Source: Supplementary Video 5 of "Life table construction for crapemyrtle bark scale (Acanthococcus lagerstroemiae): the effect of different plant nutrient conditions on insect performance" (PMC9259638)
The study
The authors rear this small sap-sucking scale insect, an invasive pest of crapemyrtle, on rooted Lagerstroemia cuttings in small dishes at 25 °C under three nutrient levels. They follow individuals daily under a stereomicroscope to record developmental stages, survival, mating and egg laying.

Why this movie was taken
It is one of two movies documenting mating behaviour; this one concerns the interaction between a male and a female, the other copulation. It is a single-panel, magnified colour view of live insects, with no stain or fluorescent marker. Adult males are winged (alate); adult females are mostly sessile and secrete white wax. There are no labels, clock or scale bar in the frames shown. The nutrient treatment, the insects' ages, the exact recording set-up and the playback speed are not stated for this movie. About half of the 627 frames are distinct.

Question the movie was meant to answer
How do the male and the female behave when they are together, and does either respond to the other?

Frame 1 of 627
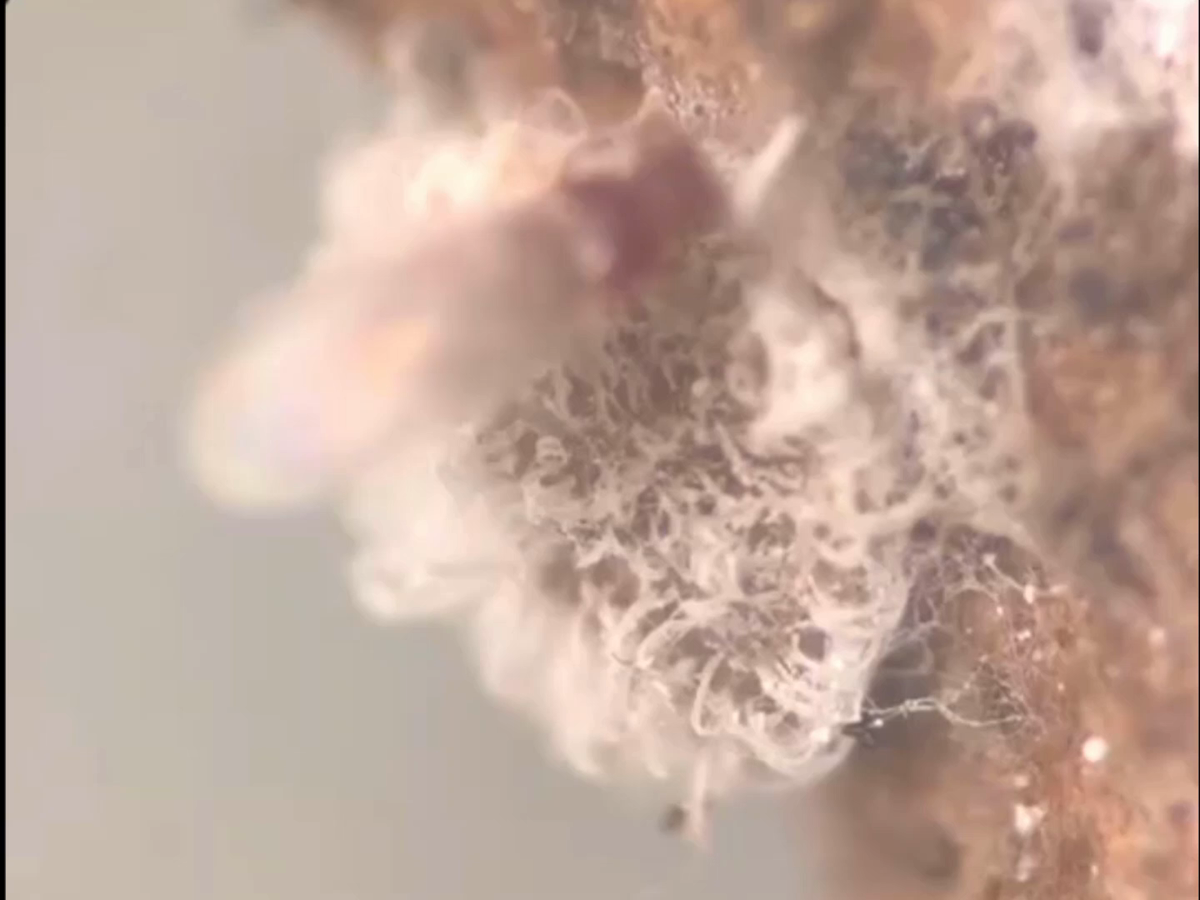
An adult female crapemyrtle bark scale sits on the bark, probably feeding, while a winged male stands on or just over her; whether they are already interacting cannot be told from one frame. Her body is hidden beneath curled, tangled wax filaments. In felt scales, epidermal glands extrude such wax through cuticular pores and ducts, and it mats into a cover that can limit water loss, deter enemies and later enclose the eggs. The smooth, thicker white patch within the mesh may be denser wax or part of her body surface.

The male is the purplish-red body at her upper flank, with pale, translucent wings extending beyond the stem; he covers part of her wax but lies outside the plane of sharpest focus, so his head, legs and genitalia cannot be resolved. In scale insects generally, adult males do not feed, live only briefly and find females largely by sex pheromone, then use antennae, legs and a slender genital sheath to locate her genital opening. The female, anchored by mouthparts in the plant, has few ways to respond beyond moving her abdomen or changing her signal; in a mealybug, a willing female raises her abdomen after the male drums her with his antennae (PMC6780847).

The movie asks whether he searches or probes her cover, and whether she moves in return. No copulation is visible yet.

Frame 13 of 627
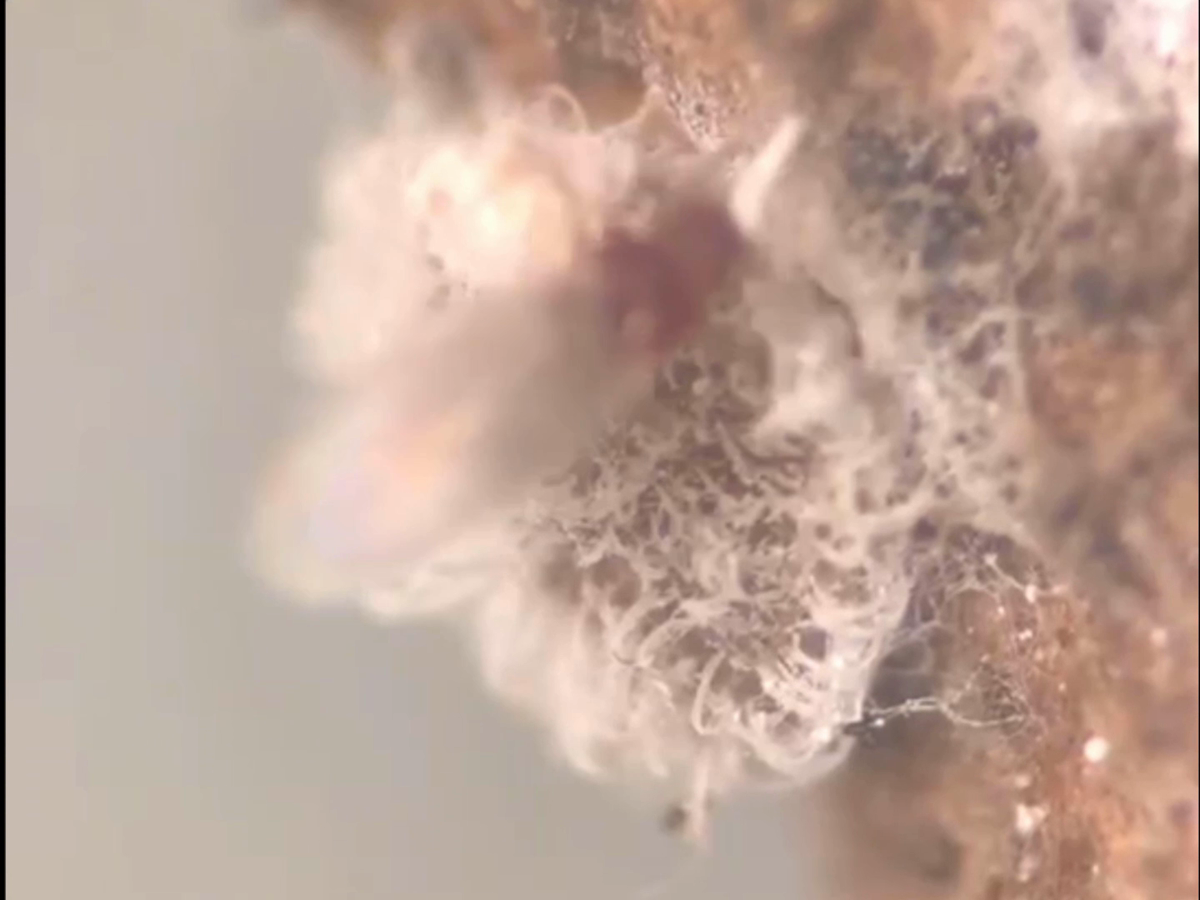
The male shifts across the female's upper flank under his own power, while her wax cover stays where it was. His body and folded wings slide along her toward her lower end and a little closer to the bark, mostly in the first half of the interval, followed by a short pause and a smaller move. His wing tips travel further than his thorax, so he also turns slightly. The bright wax above him grows larger only because he uncovers it; its own features, the felt below him and the bark barely move.

This separates the two animals' movements: she is not carrying him, and his legs are not visibly dragging her felt at this step. Walking on the loose outer wax is the simplest reading. Adult females of scale insects can still flex the abdomen although they rarely walk, but nothing here shows her doing so, and her body surface is too blurred to judge a small movement.

No abdominal probing or genital contact is resolved, so the interaction so far is his repositioning on her cover.

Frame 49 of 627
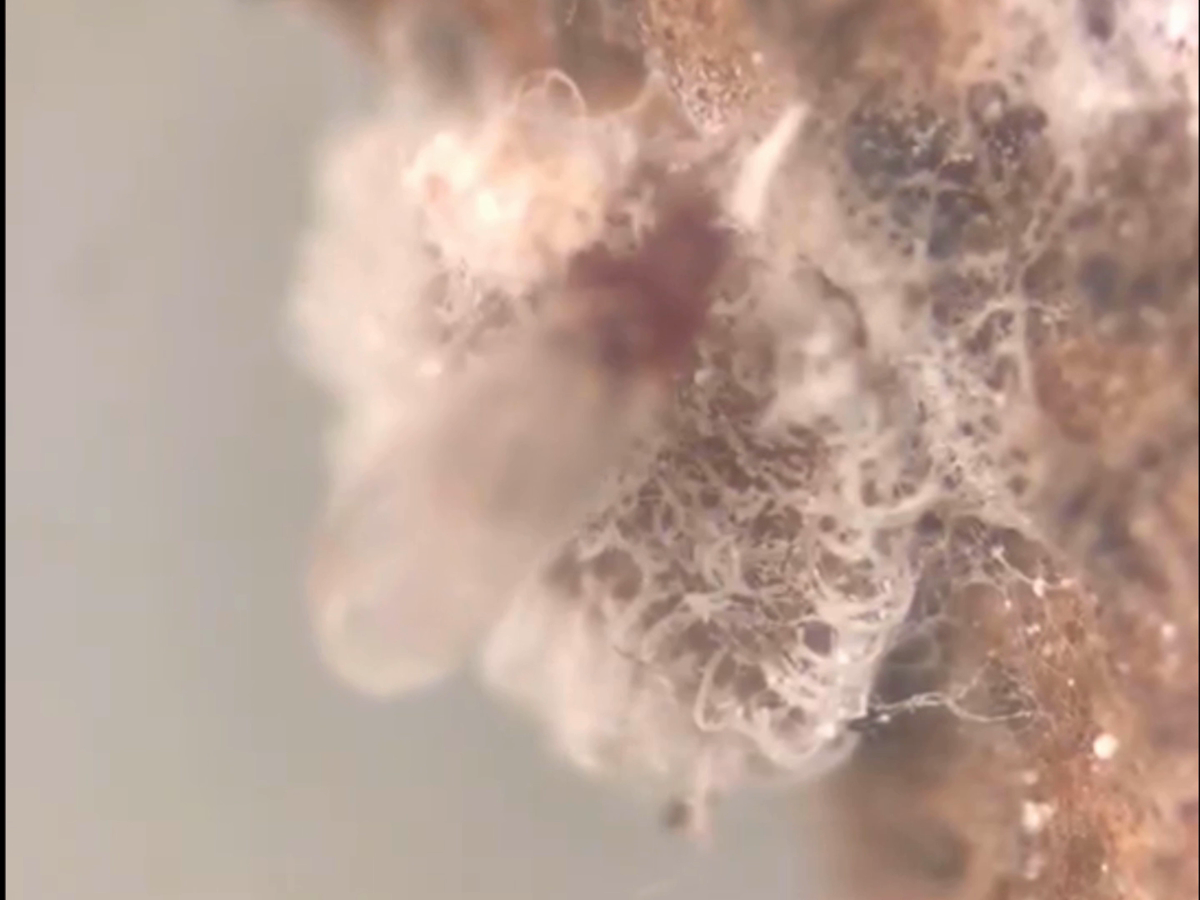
The male now pivots on the female. His purplish-red front end shifts only slightly across her upper flank, while his folded wings, and presumably the abdomen beneath them, swing through a clear arc toward her lower end. He is nearly still at first, then turns in small steps over the rest of the interval, so this is probably leg-driven turning rather than flight or wing beating. The coloured sheen on his wings fades as he turns, as expected if thin-film reflection from the membrane depends on its angle.

Her felt mostly keeps its pattern and its place relative to the bark. He can therefore reorient without her carrying him, which favours his own walking over her contractions here, though small movements beneath the wax would be hidden.

Turning could help him sample her surface with antennae and legs or bring his abdomen toward her genital opening, but it could also simply be a search for footing. His genital sheath remains unresolved, and she shows no clear response.

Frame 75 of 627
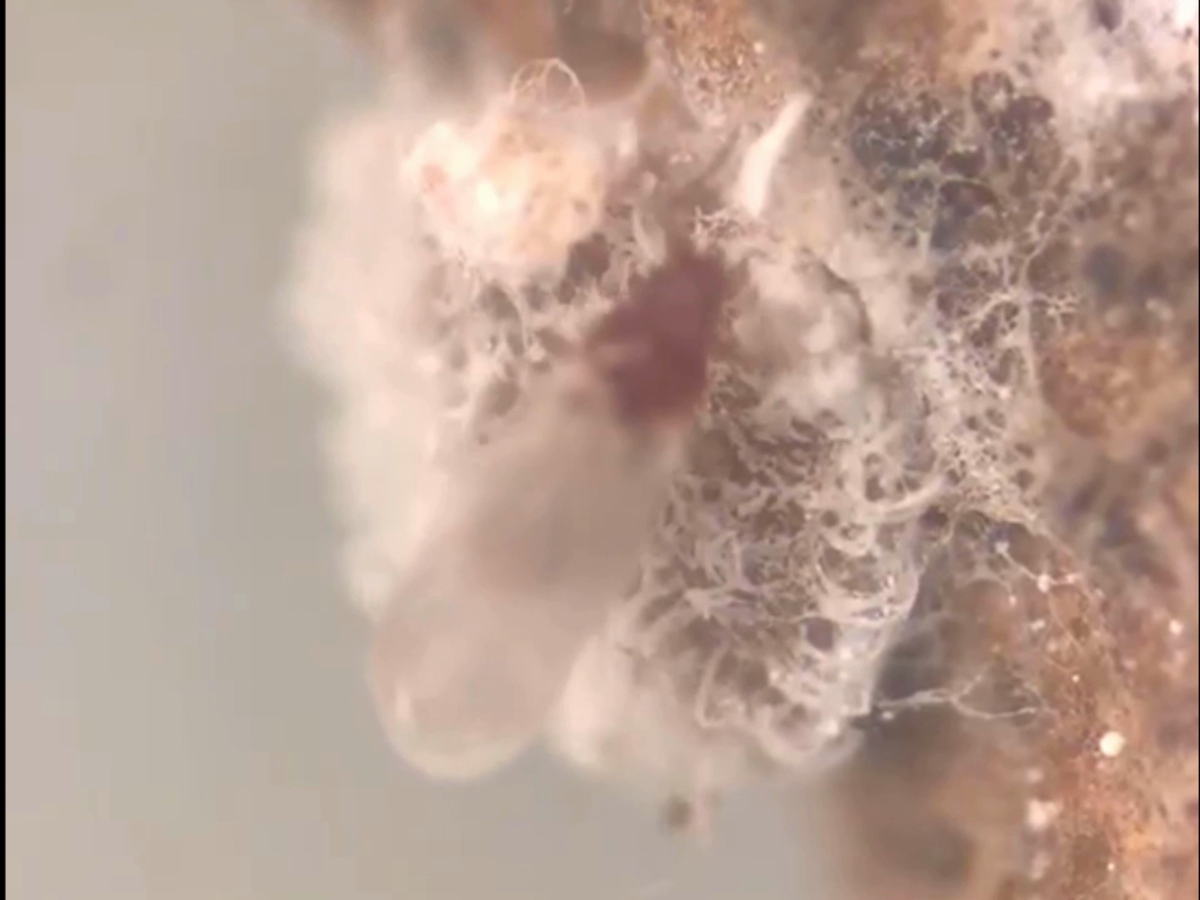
The male now backs along the female, abdomen first, while still turning slightly. His wing tips and the front of his body both shift toward her lower end, so this is no longer mainly a pivot. He first makes a small move that way, reverses it, takes one larger step, then creeps on. That stop-start rhythm fits legs finding and losing grip in loose wax. His wings stay folded, and the darker, pinkish oval beneath them, probably his abdomen seen through the membrane, travels with them.

In scale insects generally, the male must bring his rear to the female's genital opening, so backing could be a mating approach. It could equally be retreat or slipping, since her orientation under the felt is unknown and no sheath or abdominal probing is visible.

Her felt shows more open mesh where he has moved away, helped by sharper focus, but its lower fringe stays in place. She gives no clear sign of driving his movement.

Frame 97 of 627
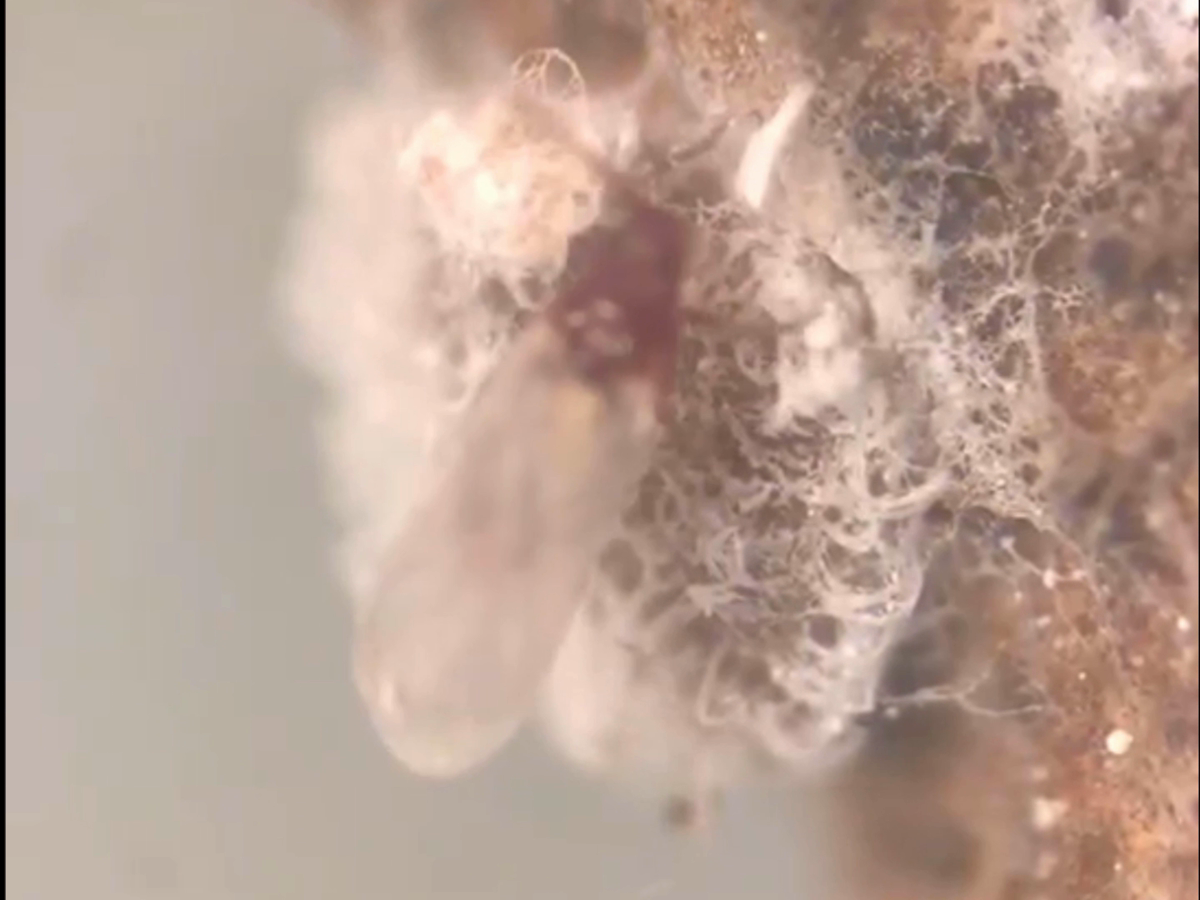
The male reverses his backing. His front end steps upward and outward across the female, toward the pale wax tuft at her upper edge, while his wing tips shift only a little outward. He holds still briefly, moves mostly in one short burst, then nearly stops. His long axis turns slightly and his thorax comes into sharper focus, though the upper bark sharpens too, so the change need not mean that he tilted or climbed.

A thin, dark projection from his side, facing the bark, is probably a leg braced in the wax. The pale wax beside it becomes more exposed as he moves. Its small shift is no larger than that of the bark and of a stiff wax rod well away from him, which all slide together as the focus is changed, so it gives no evidence that his legs tug the mesh or that she moves beneath it.

The reversal weakens the idea that his earlier backing was a committed mating approach; searching or regaining footing fits better. Neither genital contact nor a clear female response is visible.

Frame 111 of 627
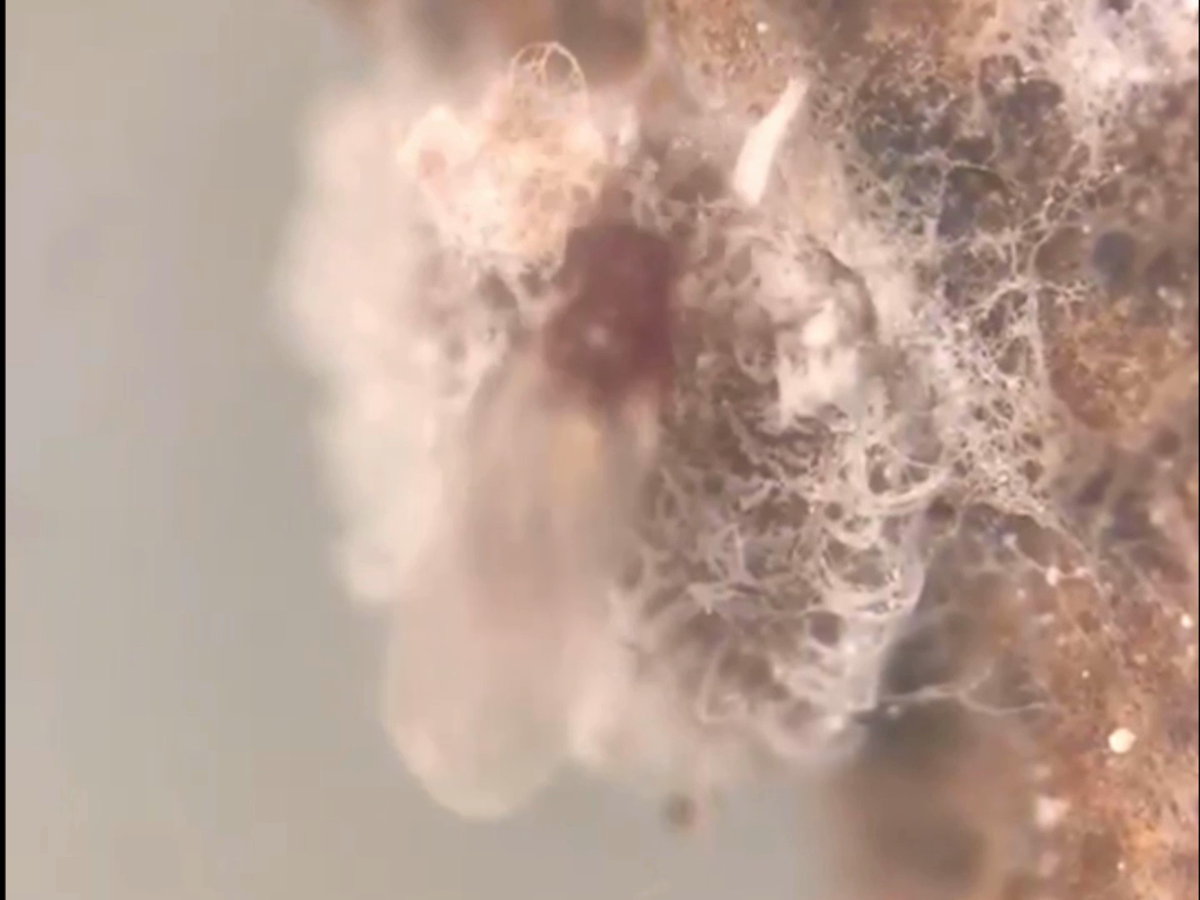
The male holds his footing for most of this interval, then abruptly starts to back and pivot. His front end retreats from the pale wax tuft, while his wing tips swing toward the bark and past the female's lower end. His thorax and wings smear although the felt and bark stay sharp, as expected when he is caught in mid-step; a lift or tilt of his body is not needed to explain it.

During the pause, a thin line runs from his head across the tuft, probably an antenna, and the side projection noted earlier stays braced in the wax. Neither is distinct during the step, most likely because they too are smeared. Pausing with an antenna against the wax would suit contact sampling, since male scale insects commonly use antennae at close range, but no tapping is resolved.

This backing repeats his earlier back-and-forth pattern, so local searching still fits best. The female's felt barely shifts, apart from slight changes in the tuft's fine loops near his head; she shows no clear response, and no genital contact is visible.

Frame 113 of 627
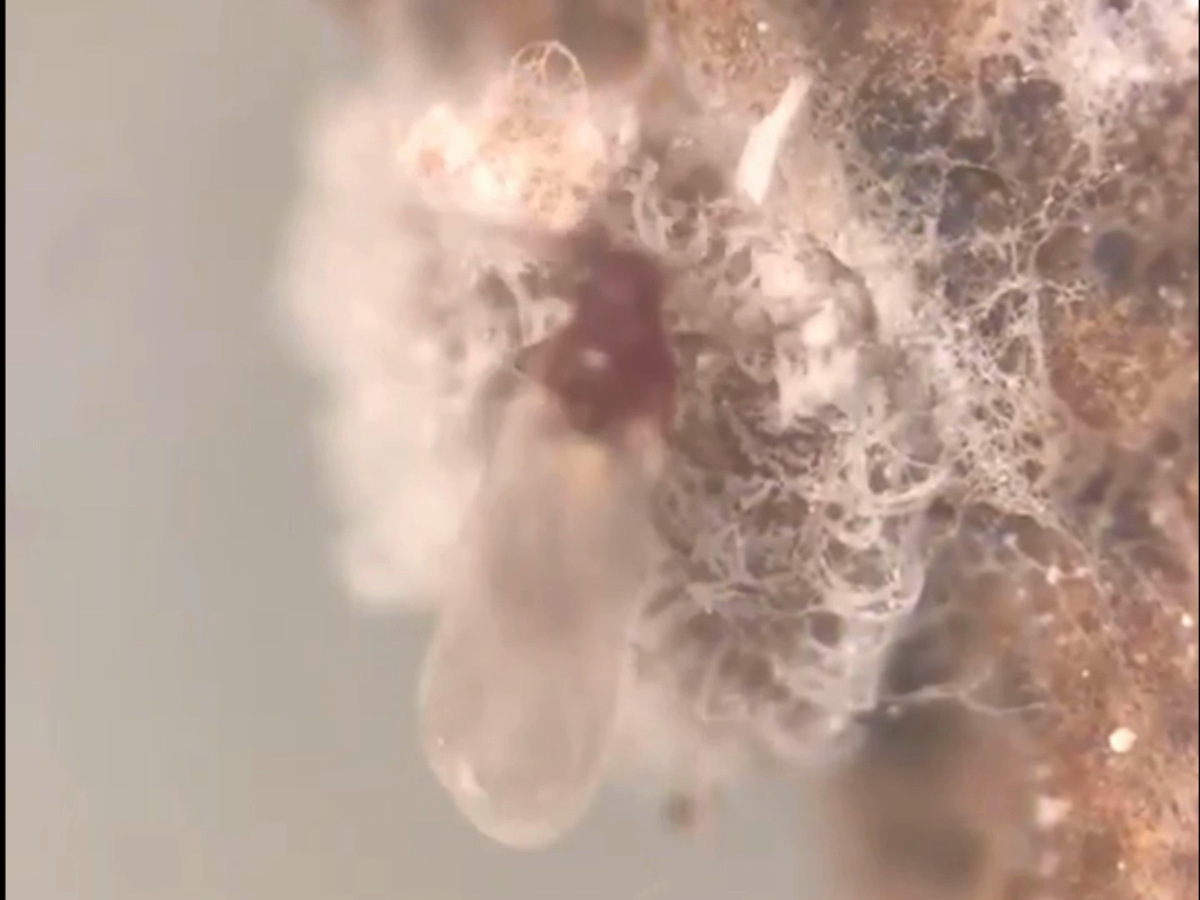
The male completes the backing step in one quick movement and settles lower on the female's felt. His head end draws back from the pale wax tuft, and his folded wings swing further toward the bark. His thorax and wing margins are crisp again now that he has stopped, so the smear was his speed rather than a change of height.

An angular projection now stands out on his side away from the bark, probably a leg bent at a joint, and a thin one faces the bark again. Legs spread to both sides would steady him on loose wax and provide the push for backing. A blurred streak also runs from his head across the tuft, perhaps an antenna still moving.

Felt beside his head is uncovered but keeps its pattern, so he moved himself rather than being carried by her. She shows no visible response, and no genital contact can be seen.

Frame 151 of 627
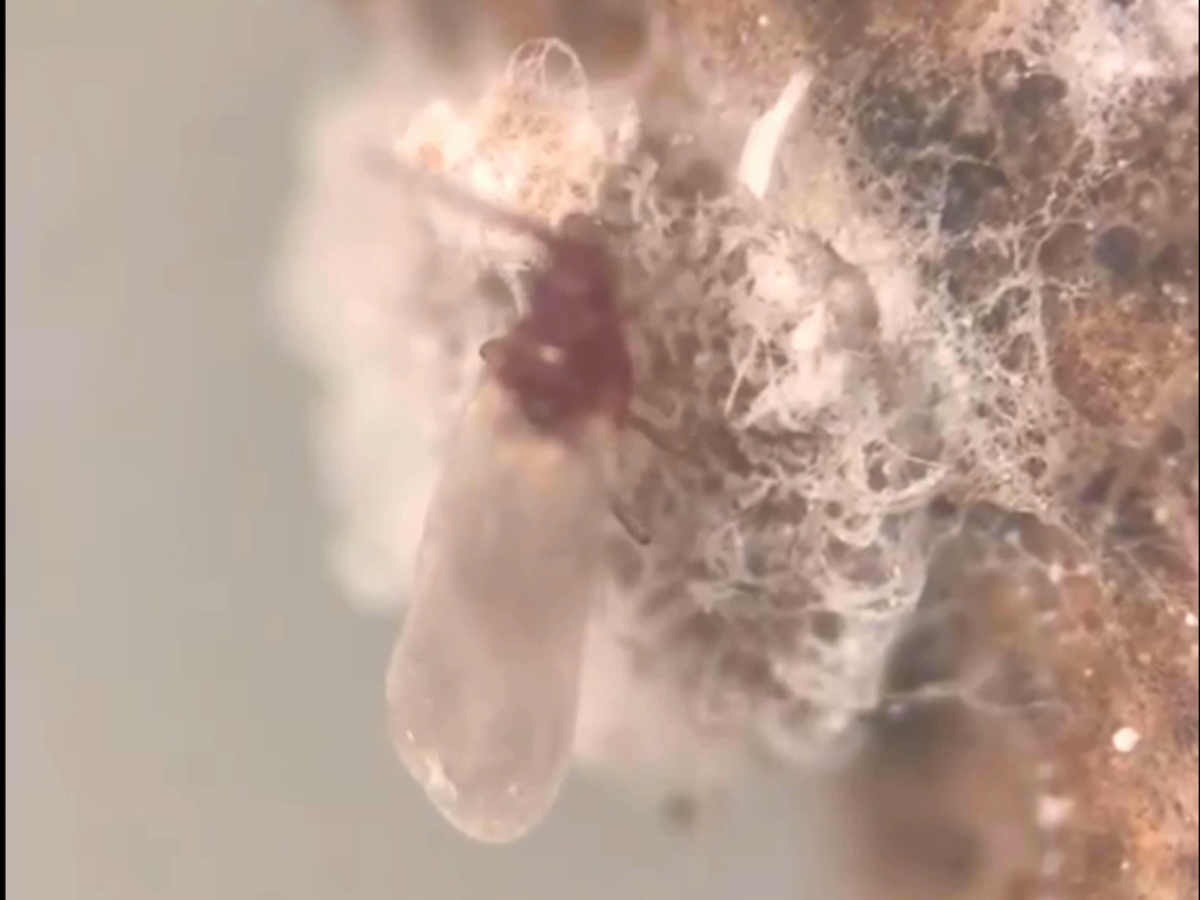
The female begins to move: the dense white patch beside the male starts sliding steadily outward, away from the bark and toward him, while the bark and a stiff wax rod nearby stay put. It travels only about a tenth of his thorax width here, but smoothly and over many frames. A straight wax strand, stretched between the patch and the surrounding felt, appears over the same time. The simplest reading is that part of her body beneath the patch, probably the abdomen, is slowly pushing out through the felt.

The male takes one short step, then stops walking while an antenna keeps moving, so he is probably exploring from a fixed stance. Two dark, thin legs stand clear on his bark side. The long process from his head, now more convincingly an antenna, first lowers away from the pale tuft, levels off, then rises across it again after he has settled. In a mealybug, males drum the female with their antennae and a willing female answers by raising her abdomen (PMC6780847). The order here would suit that, though no antennal contact is resolved and one leg might also tug the patch.

No genital contact is visible.

